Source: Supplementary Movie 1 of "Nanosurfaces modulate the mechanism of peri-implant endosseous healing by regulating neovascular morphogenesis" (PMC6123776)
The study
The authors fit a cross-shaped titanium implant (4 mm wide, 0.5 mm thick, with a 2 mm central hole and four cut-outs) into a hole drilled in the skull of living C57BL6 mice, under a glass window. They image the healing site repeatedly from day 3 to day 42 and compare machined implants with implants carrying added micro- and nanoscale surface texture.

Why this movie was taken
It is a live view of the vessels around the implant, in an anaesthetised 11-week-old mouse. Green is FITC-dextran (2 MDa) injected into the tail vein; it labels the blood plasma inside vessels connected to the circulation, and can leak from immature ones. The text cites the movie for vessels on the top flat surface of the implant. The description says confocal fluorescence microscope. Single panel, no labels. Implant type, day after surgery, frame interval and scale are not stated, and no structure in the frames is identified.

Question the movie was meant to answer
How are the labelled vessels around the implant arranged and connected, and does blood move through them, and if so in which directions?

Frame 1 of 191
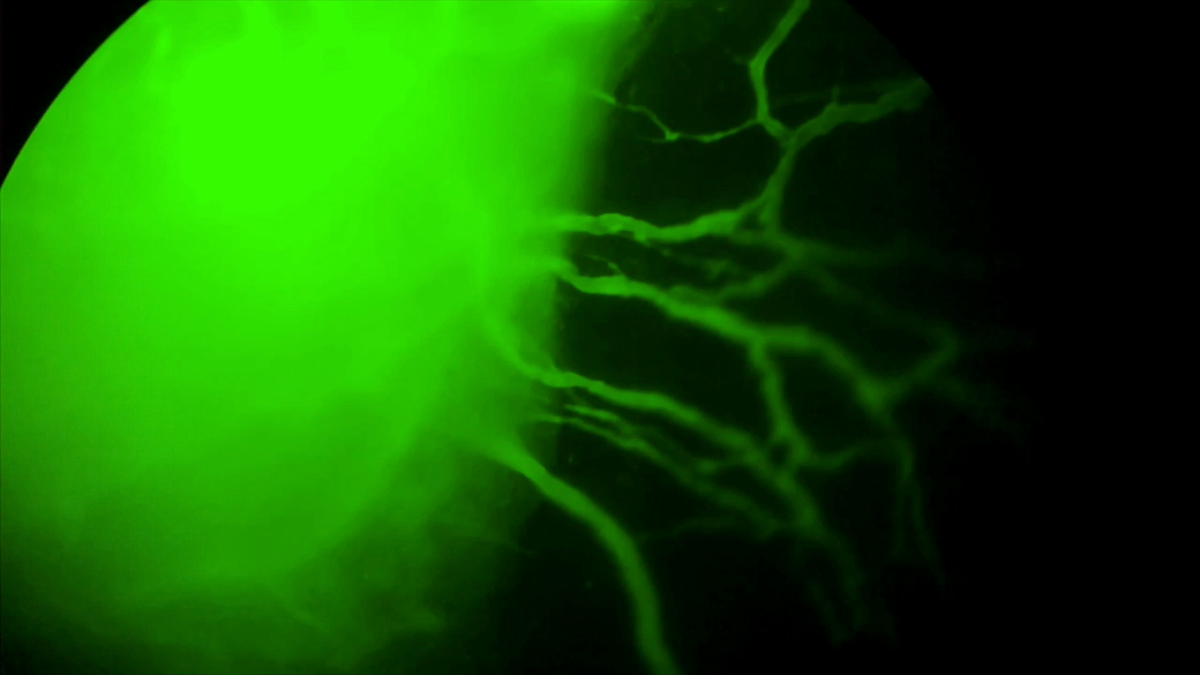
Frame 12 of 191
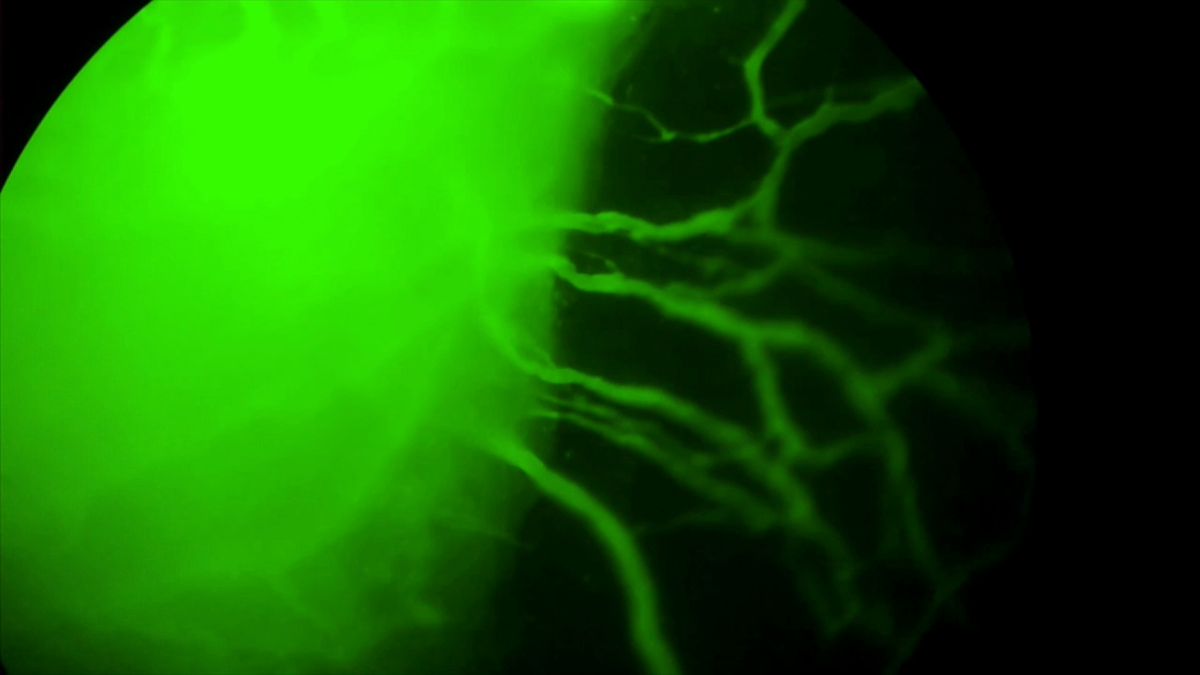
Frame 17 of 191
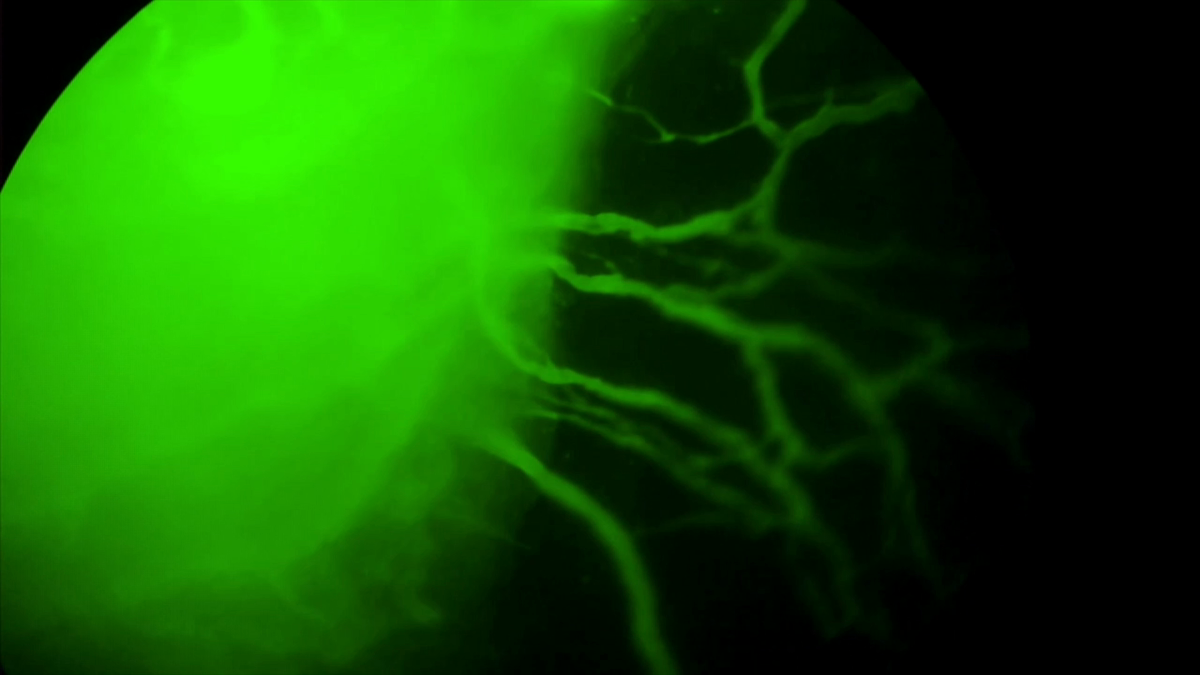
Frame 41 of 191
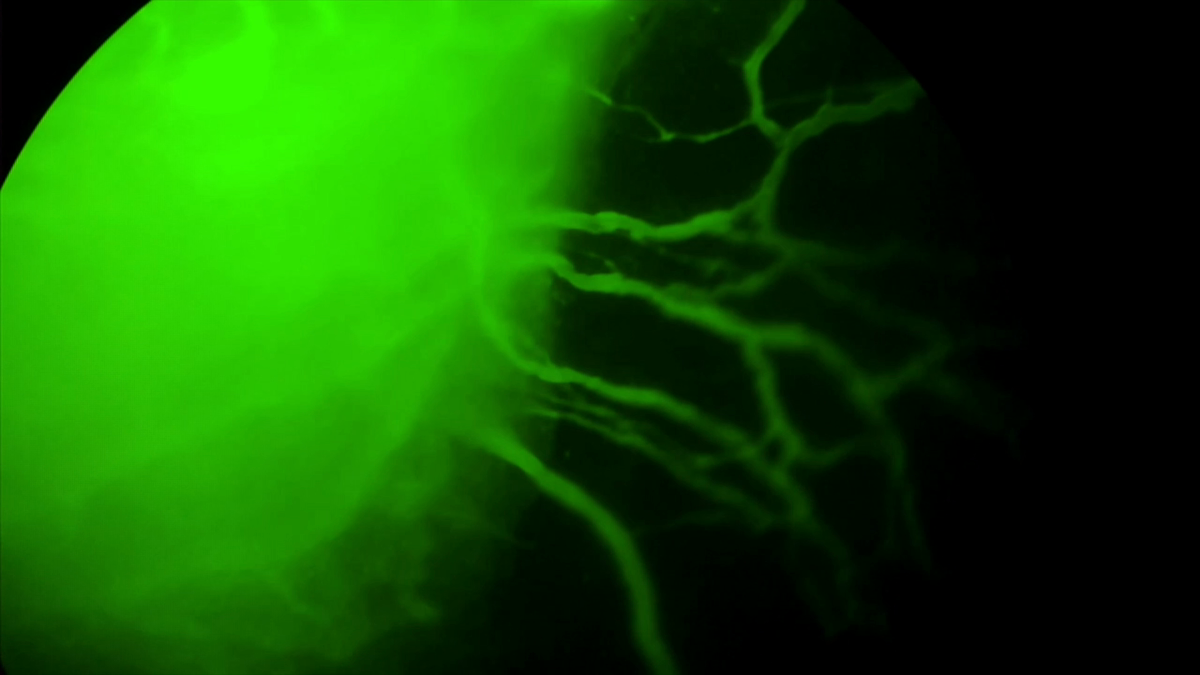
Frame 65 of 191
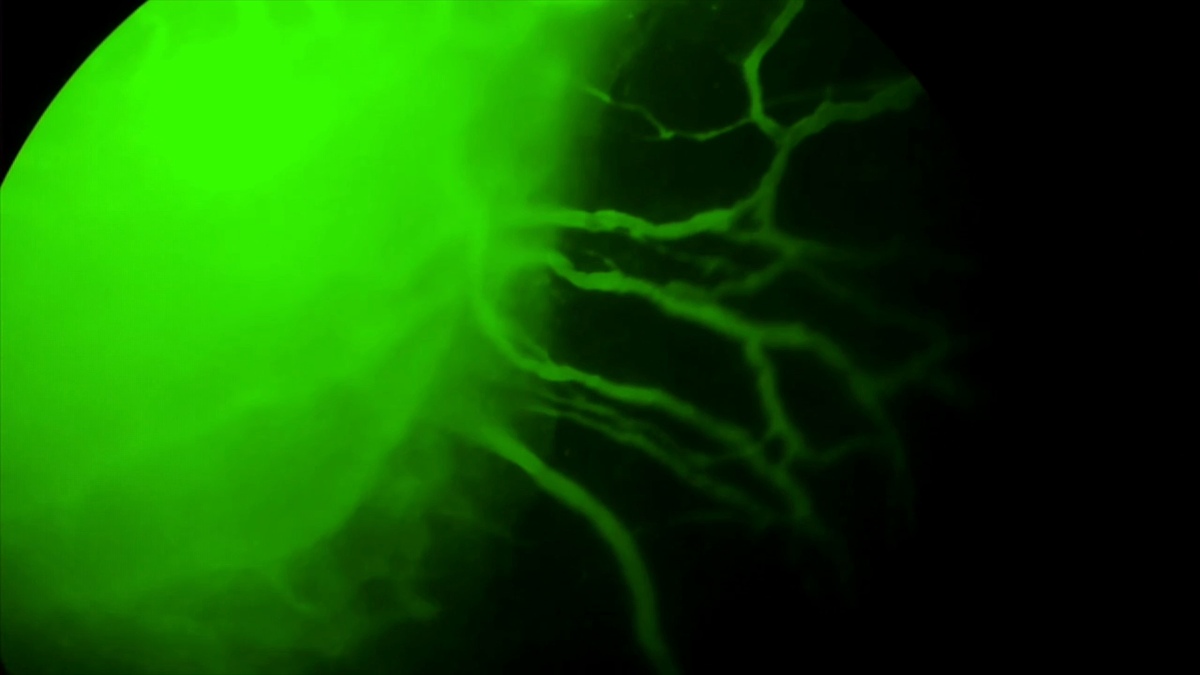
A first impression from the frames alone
Broken, stationary dextran in a capillary flanked by flowing vessels. Seen: a short curved spur, nearby specks and a faint broken streak keep the same places throughout, while bands of blood move in both neighbours. Known: vessel pruning can pass through narrowed, non-perfused lumens, and unfused sprouts can also hold static plasma. Inference: this may be a connection being pruned, or not yet opened, because it links two vessels at nearly equal pressure. Dextran taken up by perivascular macrophages would look the same.

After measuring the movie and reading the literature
Fixed dye fragments between two flowing vessels
Between two new blood vessels carrying moving blood beside a titanium implant, six small dye-filled pieces keep their places through one short recording, but they do not form one clear capillary, and the movie cannot tell dead-end vessel stubs from dye held by cells or from weak or cell-free flow.

What cannot be tested comes first. The movie has no label for vessel wall or macrophages, no later day and no photobleaching, so whether these fragments are being pruned, opening, or lying inside cells is inference. It is 1 field in 1 movie; the paper's only other movie is micro-CT.

Two new vessels beside a titanium implant run side by side. Between them, 6 of 6 dye-filled pieces keep their shape and move only with the tissue: a spur's dot and tip on the second vessel, a speck, and a dot, streak and blob beside the upper vessel. They are not dust. Blood moves leftward in 2 of 2 neighbours, at about 12 and 30 px per frame, and branches from a shared junction run toward each.

"Stationary dextran in a capillary" goes further than the pixels. First, 0 of 3 possible joins between the pieces and their neighbours is unbroken, and the spur points away from the streak. Second, stillness is only partly shown. Bands as strong as the upper vessel's, moving at 3-30 px per frame either way, would have been seen in the streak; quarter-strength or very slow ones would not, and the spur is too short to test. Against my reading, the streak holds two weak leftward signals above chance. The one at the upper vessel's speed also appears just off the streak, so it is probably haze; the one at 1.5 px per frame does not, and is unexplained. Third, a continuous thin vessel in the same field also lacks bands, so their absence does not mark a broken vessel. Fourth, 4 of 4 isolated dots away from capillaries are just as fixed, which favours uptake by cells, or debris, for some specks.

My best reading is mixed: mainly short dye-filled stubs, growing or regressing (0.45); phagocytes or debris as main cause (0.30); a perfused capillary with weak or cell-free flow, partly out of focus (0.20); artefact (0.05). A specific cross-link being pruned or opened is about 0.10. Equal pressure was not measured.

The paper does not describe these fragments in the passages read, but reports fragmented, partly joined and later regressing vessels, and its figures show blind stubs. The nearest paper opened shows broken lumens in regressing and joining retinal vessels; preferential pruning in low-flow loops is also known. What remains new is one unlabelled sighting. Later imaging with endothelial, collagen IV and macrophage labels, and photobleaching one piece, would settle it.

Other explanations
(1) Dextran taken up by, or stuck to, phagocytes or debris. For: 4 of 4 isolated dots tested away from capillaries, (567,454), (585,577), (715,87), (671,51), are tissue-fixed (y r 0.81-0.97), and the 2 measured are 6-8 px wide, like the dots here. The 2 fainter ones match their templates less well (minimum 0.63-0.64). The blob is triangular and cell-like. Against: spur and streak are elongated and run off vessels; no macrophage label. About 0.30 as the main cause; likely for some specks.
(2) A perfused capillary, partly out of focus, with cell-free plasma, weak or slow flow, or flow too uniform to band. For: dye must have arrived after tail-vein injection; 1 of 1 continuous thin vessel also lacks bands; weak leftward signals in the streak; the movie looks wide-field with strong haze (inference). Against: parent-strength bands at 3-30 px/frame are excluded in the streak; the -12.5 signal is also off the streak; gaps do not fill at any focus seen. About 0.20.
(3) Display, compression or dust artefact. Against: 6 of 6 pieces move with tissue. About 0.05.
PRESSURE: 'nearly equal pressure' was not measured. Both neighbours flow leftward and receive branches from a shared junction, compatible with a small difference, but apparent speeds differ about 2.5-fold.

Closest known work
NEAREST: PMC4401640 (opened at keyword passages): mouse retina; lumen breaks are the first visible sign of regression and leave isolated luminal patches, mostly in non-perfused segments, and the same arrangement occurs in anastomosis. Same: broken-looking lumen, ambiguous between opening and closing. Differs: stained endothelium, junctions and collagen IV, fixed tissue. What is left as new: only a live sighting of 6 fixed dye pieces between two flowing vessels beside titanium, with their identity unknown.
PMC4401649 (opened): zebrafish pruning with lumen collapse before or after cell rearrangement. Differs: embryo, endothelial reporters, time-lapse.
PMC3419171 (opened): zebrafish brain; 90 of 107 pruned segments lay in internal loops, with low and variable flow before pruning. Same: redundant-loop logic. Differs: followed to disappearance.
PMC6863948 (opened): rat cornea; constricted vessels with reduced flow, and non-perfused basement-membrane sleeves. Differs: sleeves not dye-filled.
PMC9678361 (opened): vessel regression in mouse cranial defects; no such fragments in the passages read.
PMC3795766 (opened, a check: no passage matched; abstract): vessel pruning in zebrafish eye.
No paper returned by the searches describes such fragments at an implant, or confirms 2 MDa dextran uptake in a skull window.

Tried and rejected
Registration on local high-pass texture, then kymographs and velocity correlation on 15 paths with vessel, thin-vessel and background controls. The first thin-top-vessel path was off the vessel (net about -1) and was redrawn with ridge snapping. Local-maximum tracking failed on spur dot and tip; replaced by template tracking. Injection of real and synthetic bands: power in the streak at full strength from 3 to 30 px/frame, little at 1.5, none at quarter strength; no power in the spur. Weak streak signals against frame-shuffled nulls and 6 off-streak or void paths: the -12.5 signal is shared with paths 8-9 px away, the -1.5 signal is not; several speeds were tried without correction. Three continuity paths: no unbroken ridge. Piece-to-parent brightness as a bleaching test: uninformative. The automatic spot list mixes vessel nodes and compression texture, so only 4 hand-picked isolated dots are counted. Circle fit for scale was not usable.

